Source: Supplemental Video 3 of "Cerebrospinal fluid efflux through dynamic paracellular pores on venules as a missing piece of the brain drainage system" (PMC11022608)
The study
The authors inject fluorescent tracers into the cerebrospinal fluid (CSF) of living, anaesthetised mice and film the cortex through a closed cranial window (dura intact), to ask by which routes CSF and interstitial fluid solutes leave the brain. They compare healthy wild-type mice with APP/PS1 Alzheimer's model mice, and also test added zinc.

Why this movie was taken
It is part of the basic real-time description of tracer movement near cerebral venules. The text cites it for healthy mice, so this is most likely a wild-type C57BL/6 male; the file itself does not state genotype. Green is FD4, a 4 kDa fluorescein-dextran infused into the cisterna magna, which marks CSF. No red blood-plasma channel is shown. It is a single panel, probably from the dynamic CCD camera mode (0-100 µm below the pia). White lettering is an added caption and is not data. Scale bar 100 µm. Frame interval and total duration are not stated.

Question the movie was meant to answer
Where is the CSF tracer relative to the venules, and does it move over time, and if so where and how?

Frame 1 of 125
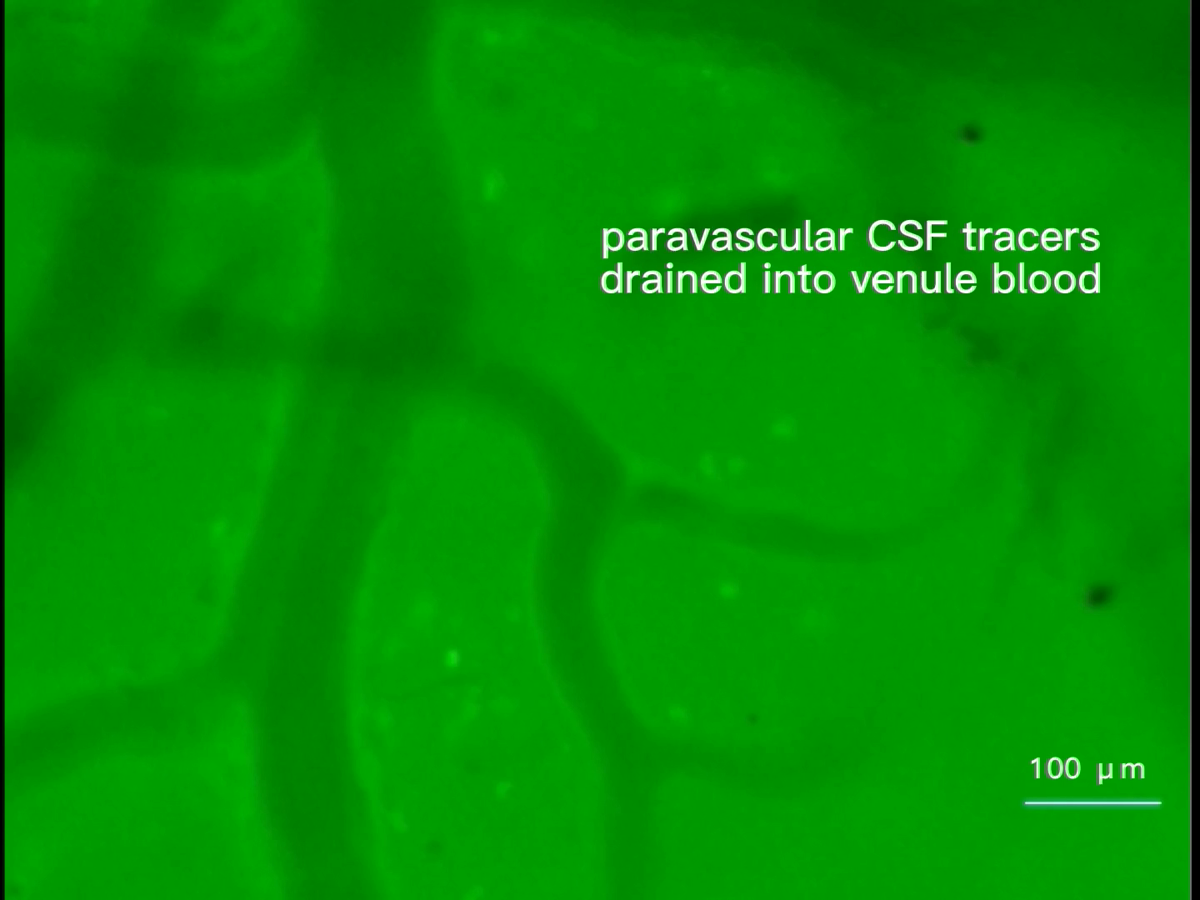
This is the surface of a living mouse cortex, where venules collect capillary blood and join wider pial veins beneath the intact dura. CSF fills the subarachnoid space around these vessels and exchanges with interstitial fluid in the tissue below. Known outflow routes include meningeal lymphatics and paths along cranial nerves; whether solutes also cross venule walls directly into blood is debated, and that is what this movie probes. The caption gives the authors' answer, which the frames must still support.

FD4 has already reached this region, since the tissue and CSF between vessels fluoresce fairly evenly. The vessels, a trunk roughly 70-90 µm wide with branches of about 25-45 µm, stand out as darker channels, so their blood holds less tracer than the surroundings, helped by haemoglobin absorbing light. Their lumens are not black, but out-of-focus tracer above and below could account for that as well as tracer in plasma. Faint brighter edges along the trunk and the curved branch suggest FD4 collecting in a paravascular space or the vessel wall. The scattered bright spots are possibly perivascular or meningeal macrophages that have taken up dextran. The blurred vessels crossing over the trunk probably lie at another depth, perhaps in the dura. One frame cannot show direction of movement.

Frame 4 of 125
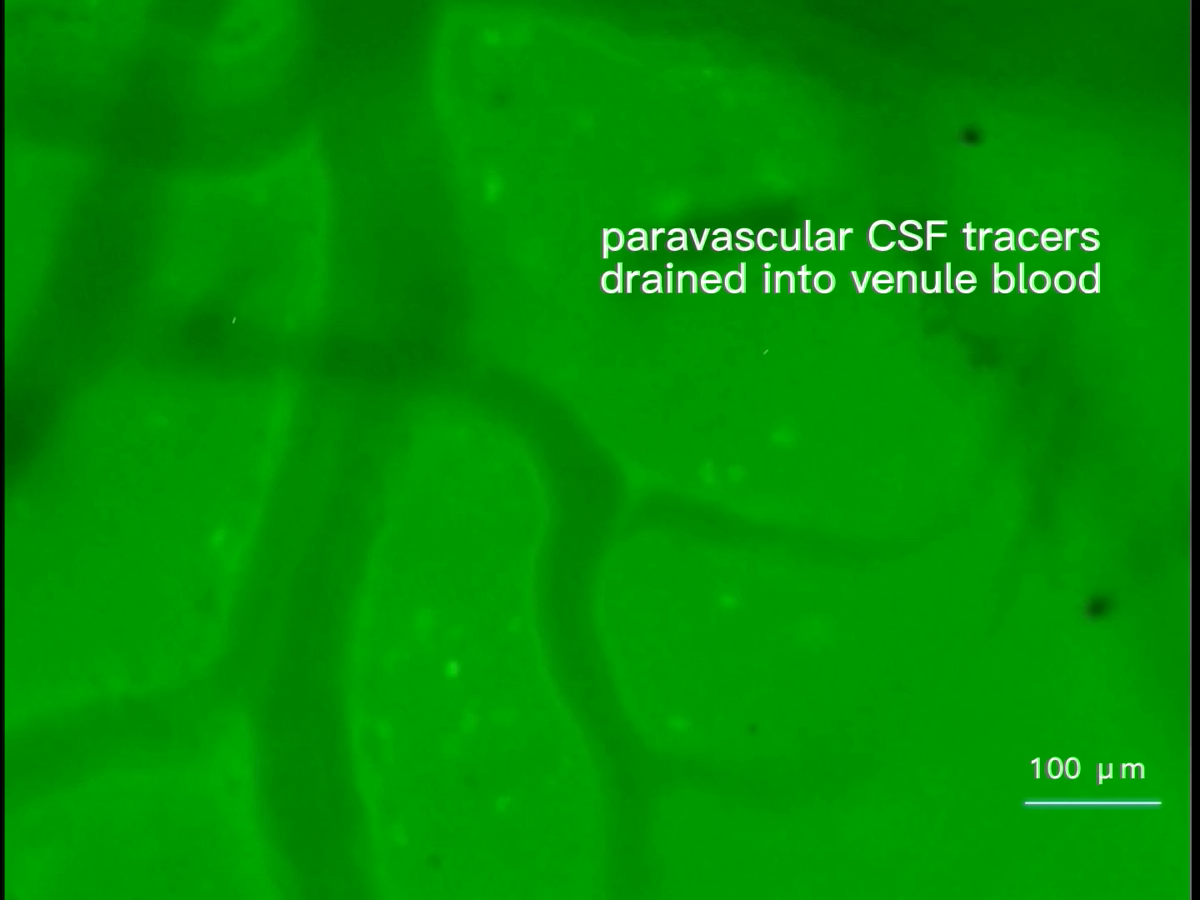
The venules and the FD4 around them keep the same arrangement here, although the picture shifts once. Between the last two frames the lower part of the field moves by about 8 µm, the middle by about 5 µm and the top hardly at all, all along one axis and with no sideways movement. Vessels and bright cells go together. A heartbeat or breath lifting the cortex would not readily stretch the tissue this way, so a jolt during an uneven camera readout is more likely, and I would not read it as physiology.

The venules remain darker than the tissue, with FD4 still faintly outlining their walls, and no tracer front crosses into a lumen. The trunk shows lengthwise bands: above the side tributary's junction, a lighter band runs up the tributary's side and a darker band fills the rest. In venules generally, blood from joining tributaries runs side by side without mixing. These bands are probably two such streams, differing in red-cell or tracer content, which would make flow in the trunk run upward from that junction. Tiny new dashes have appeared in the tissue; they look drawn on rather than tracer.

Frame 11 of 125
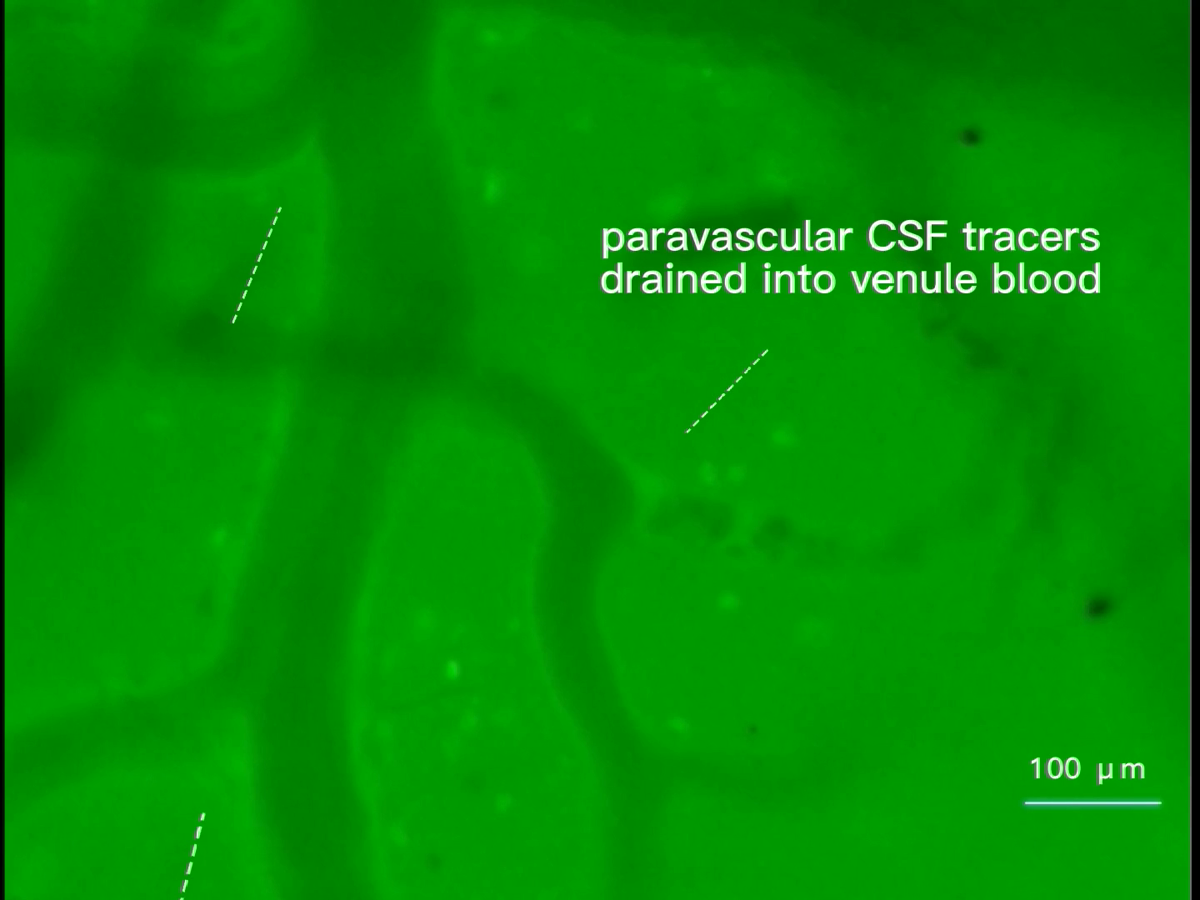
The small venule feeding the curved branch stops carrying its blood as a smooth column. Its lumen pales slightly first, then from one camera exposure to the next it shows irregular red-cell clumps with gaps. The lumen as a whole is about as dark as just before, so few red cells have been lost. Flow has probably slowed or stopped: moving cells smear into a smooth column during an exposure, while slow ones show up as separate clumps. Red cells arriving unevenly is an alternative. Neighbouring tissue and bright cells hold position and sharpness, so brain motion or defocus is unlikely.

The mouth of the venule clears of red cells and becomes slightly brighter than the adjoining tissue, as does one gap between clumps. Loss of haemoglobin alone would not be expected to make the lumen brighter than tissue, so fluid richer in FD4 probably lies there, either tracer-bearing plasma or paravascular tracer beside the wall that blood had masked. One exposure cannot separate these, or show which way the clumps travel. The trunk and curved branch remain dark, with no tracer visibly crossing their walls. The dashes have grown into annotation lines.

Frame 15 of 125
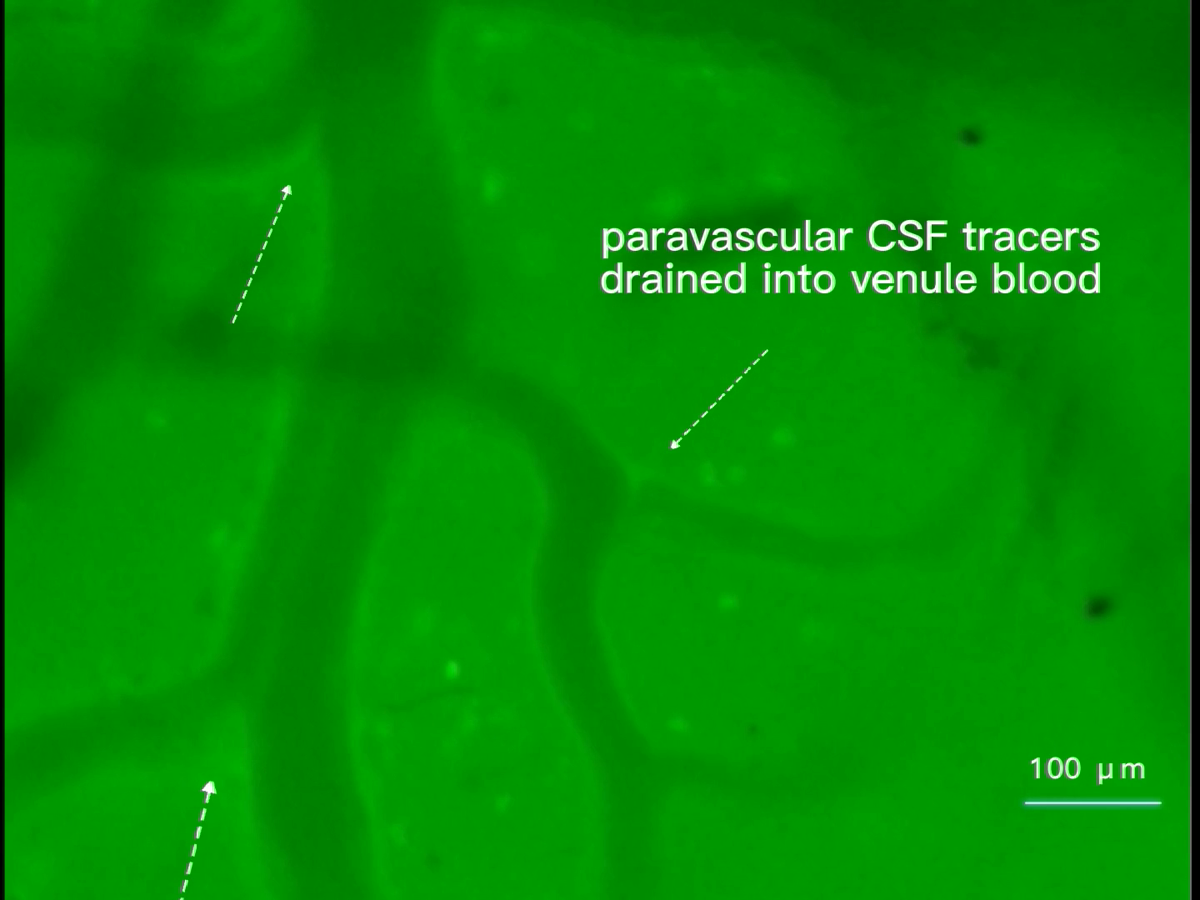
The small venule carries a continuous column of blood again, so its broken state was temporary. The clumps look motionless for several frames only because one camera exposure is repeated; the next exposure shows a smooth, dark lumen about 20 µm wide rejoining the curved branch. Red cells have probably picked up speed and smear into a column once more. How long the stall lasted cannot be told, because it was caught in a single exposure.

As blood returns to the mouth, the bright gap there shrinks to a small wedge beside the wall. This reversal argues against a lasting build-up of FD4, and fits either a short plug of tracer-bearing plasma that flow has swept away or paravascular tracer masked again by haemoglobin. No clear bright bolus appears in the curved branch. A thin dark line, probably a capillary carrying red cells, also becomes clearer in the tissue beside the trunk. FD4 still faintly edges the larger venules and has not visibly crossed their walls. The completed arrows show the authors' proposed entry sites, not measured flow.

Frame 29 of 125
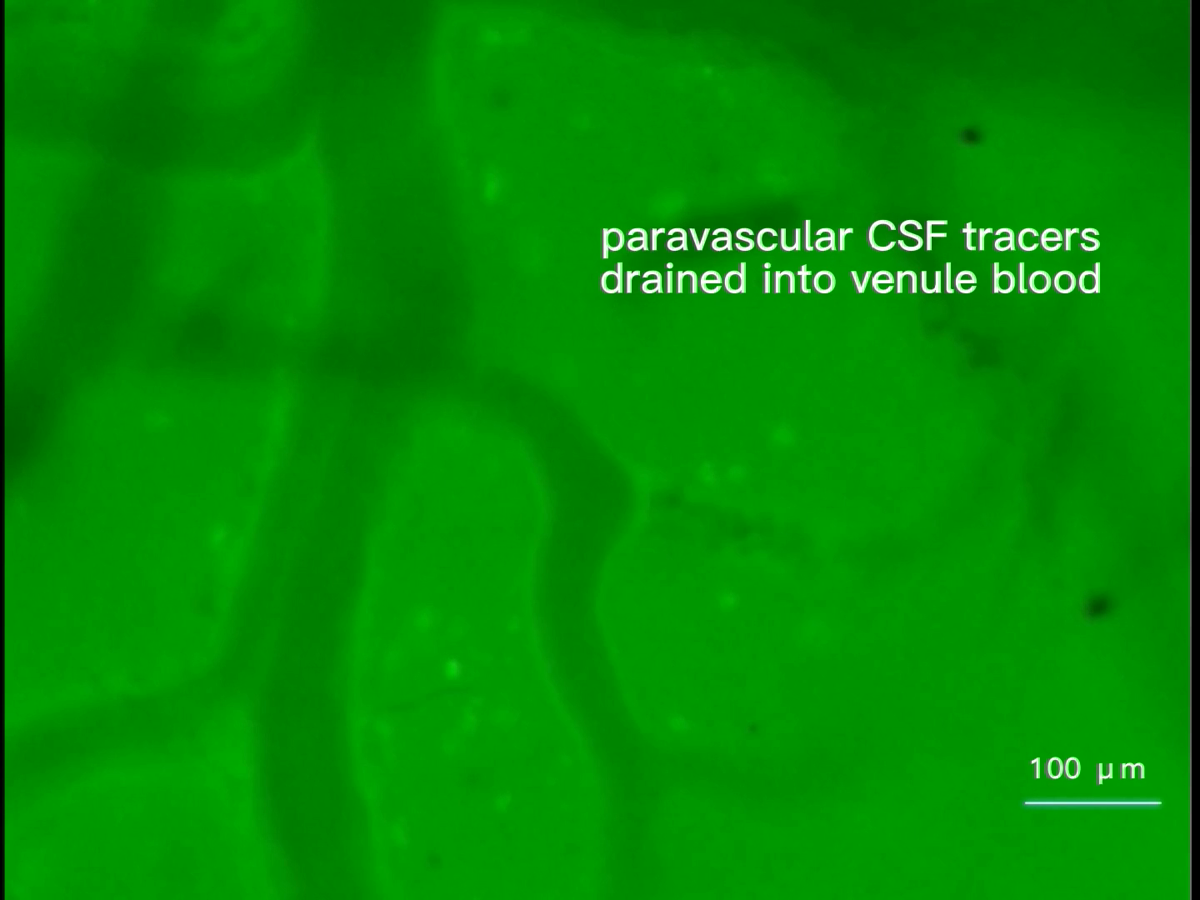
The small venule first carries a pale, cell-poor stretch and then nearly stops. Its column is continuous at first, then a gap opens about 150 µm upstream of the curved branch while the lumen stays dark on both sides of it. This fits a run of plasma with few red cells arriving from upstream, perhaps because capillaries supply cells unevenly. In the last exposure the column nearer the junction resolves into clumps, which lie within about 2 µm of where its darker patches were just before. The venule is no paler overall, so flow has probably almost stopped rather than emptied the vessel.

The mouth clears of red cells at the same time, and FD4 fluorescence spans it along the edge of the curved branch, about as bright as tissue. It could be paravascular tracer uncovered as haemoglobin clears, or tracer-bearing plasma leaving the venule. No bright stream continues into the curved branch's dark blood, so entry remains unproven.

The episode follows the first by 18 frames, but the clumps and gaps are arranged differently, so this is a new event in the same venule.

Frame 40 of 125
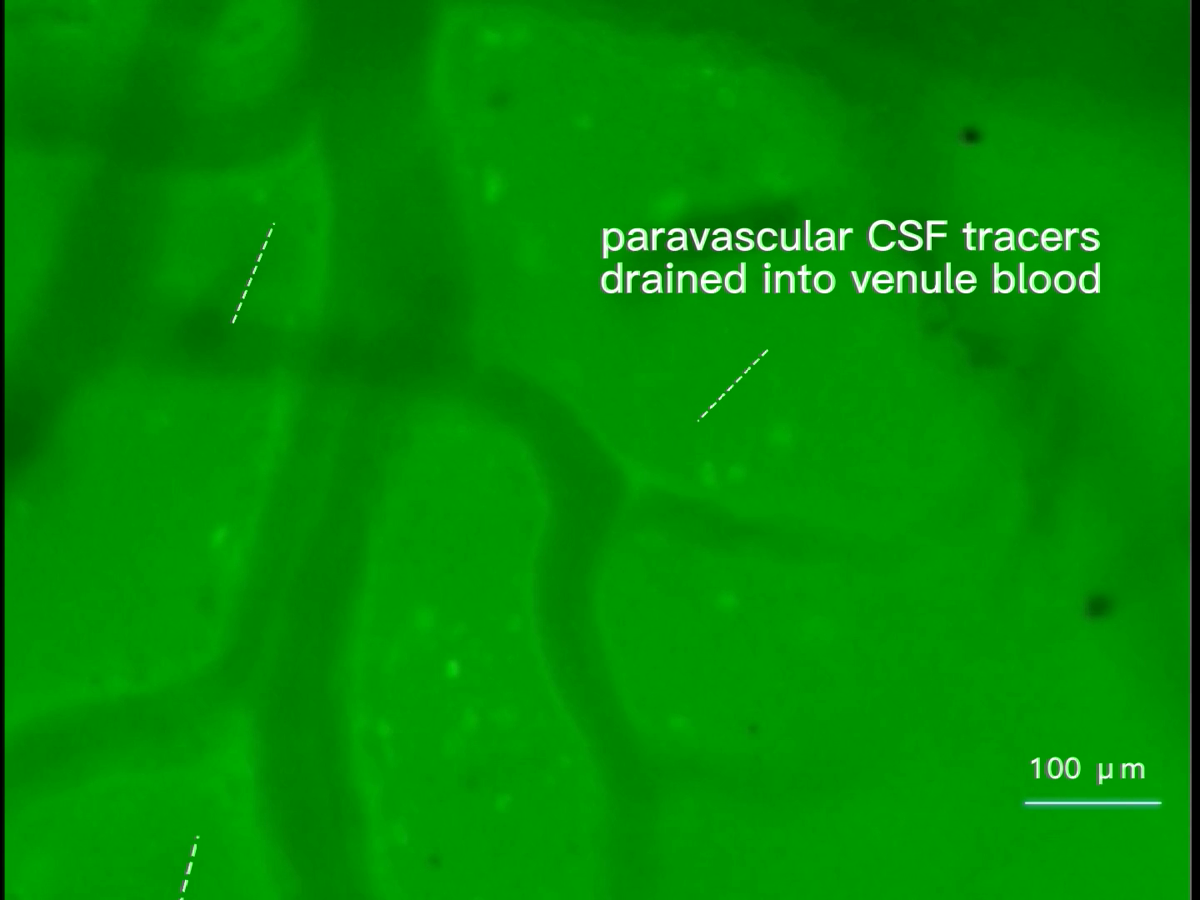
The small venule is flowing again, and its pale gap shows the direction. The cell-poor stretch that lay about 150 µm from the curved branch at frame 29 lies roughly 30 µm closer in the next exposure. By frame 36 the upstream lumen is solidly dark and the paleness is at the mouth, most simply because the same stretch has moved on. Blood in this venule therefore probably runs toward the curved branch, as expected for a venule draining into a larger one, although exposures are too sparse to be sure the gap is the same one.

At frame 40 dark blood fills the mouth and the column is a little paler at its far bend, so red-cell content still varies along it. The FD4 rim at the mouth is fainter now that blood fills the opening, so haemoglobin probably masks part of it. That makes its earlier brightness weak evidence for tracer arriving, and no bright stream follows the cells into the curved branch. The redrawn arrows add nothing about flow.

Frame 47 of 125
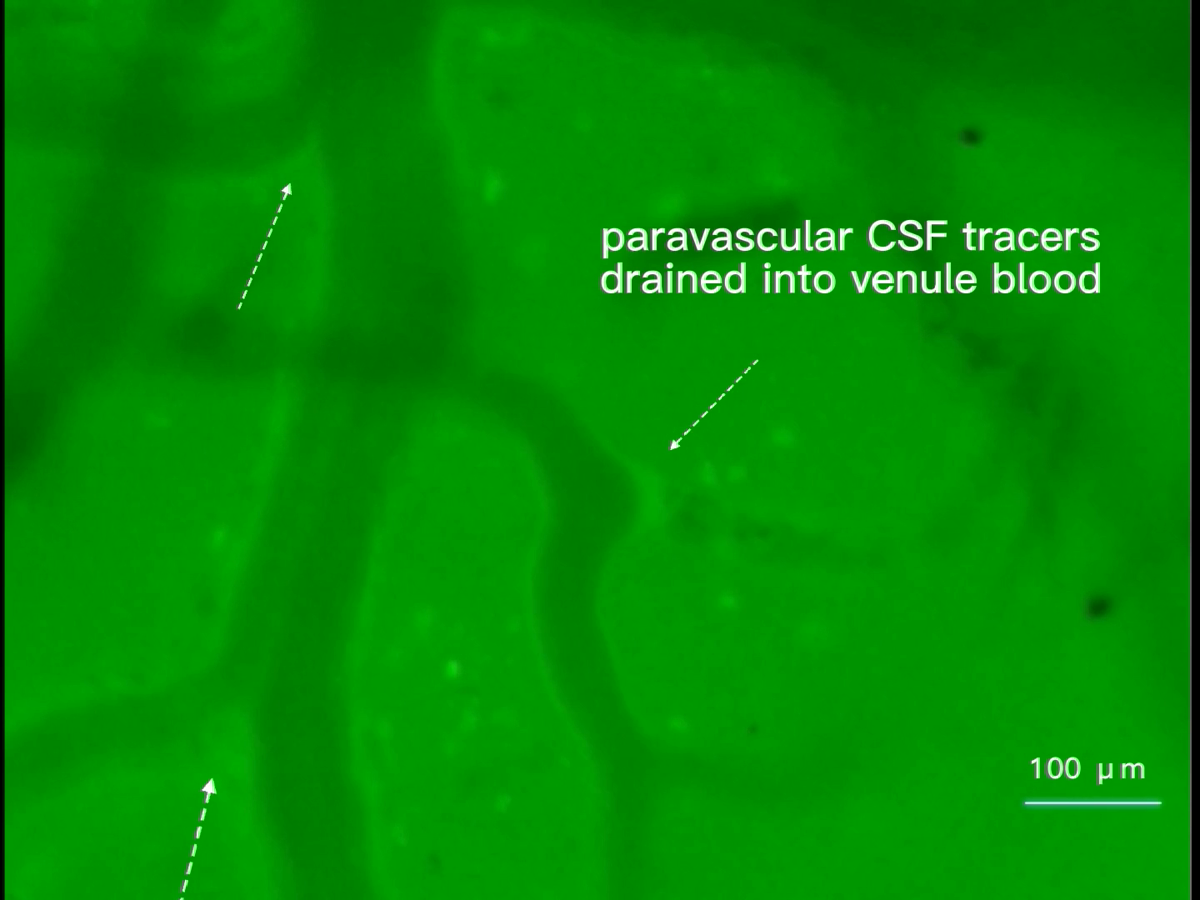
The small venule stalls a third time, and its blood sits in separate clumps. The column stays continuous for most of this interval, still faintly reaching the upstream bend, then appears as clumps in the next exposure. The lumen as a whole is as dark as before, so a sudden slowing of flow fits better than a loss of red cells. Stalls near frames 11, 29 and 47 are five camera exposures apart, and each has its own pattern of clumps, so this is a repeating event rather than replayed footage. A rhythm such as breathing, acting through venous pressure, could drive it; that is a guess, because no time base is given.

The mouth clears over about 25 µm, and FD4 fluorescence there is distinctly brighter than tissue. Dark blood in the curved branch bulges toward the opening, and below the mouth its edge on that side moves outward by about 2 µm while the opposite edge stays put. The curved branch has therefore not simply swollen; its blood takes over space that the venule's inflow occupied. The bright area stops at this edge, with no stream continuing downstream in this exposure, so it does not yet demonstrate tracer entry.

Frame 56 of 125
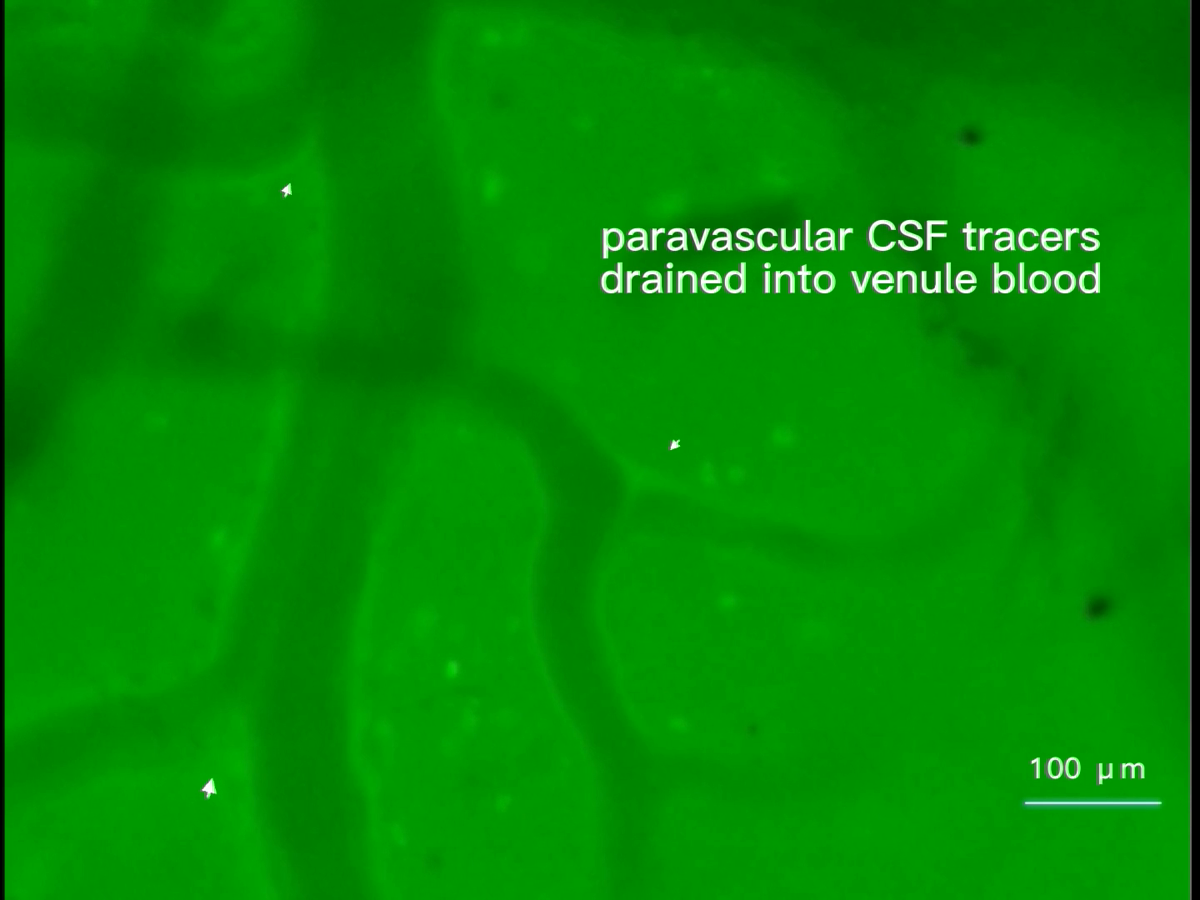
The small venule starts flowing again, and a thin bright line appears in the curved branch as it does. At frame 50 a pale but continuous column has replaced the clumps. In the same exposure a bright line runs from below the mouth along that side of the curved branch to the next junction, roughly 120 µm, while the rim on the opposite wall barely changes and bright cells stay equally sharp. A focus change is therefore unlikely. The line fits fluid from the cleared mouth being swept downstream against the wall, as blood from a joining venule usually runs. That fluid could be plasma carrying FD4, or simply a cell-free layer that uncovers paravascular FD4 along the wall.

By frame 54 the line has faded and the venule's column is darker, especially along its middle, so more haemoglobin is passing. The bulge of dark blood has retreated from the mouth, leaving a small bright wedge at the junction's corner. The bright line is compatible with tracer entering blood, but it does not show tracer crossing a wall.

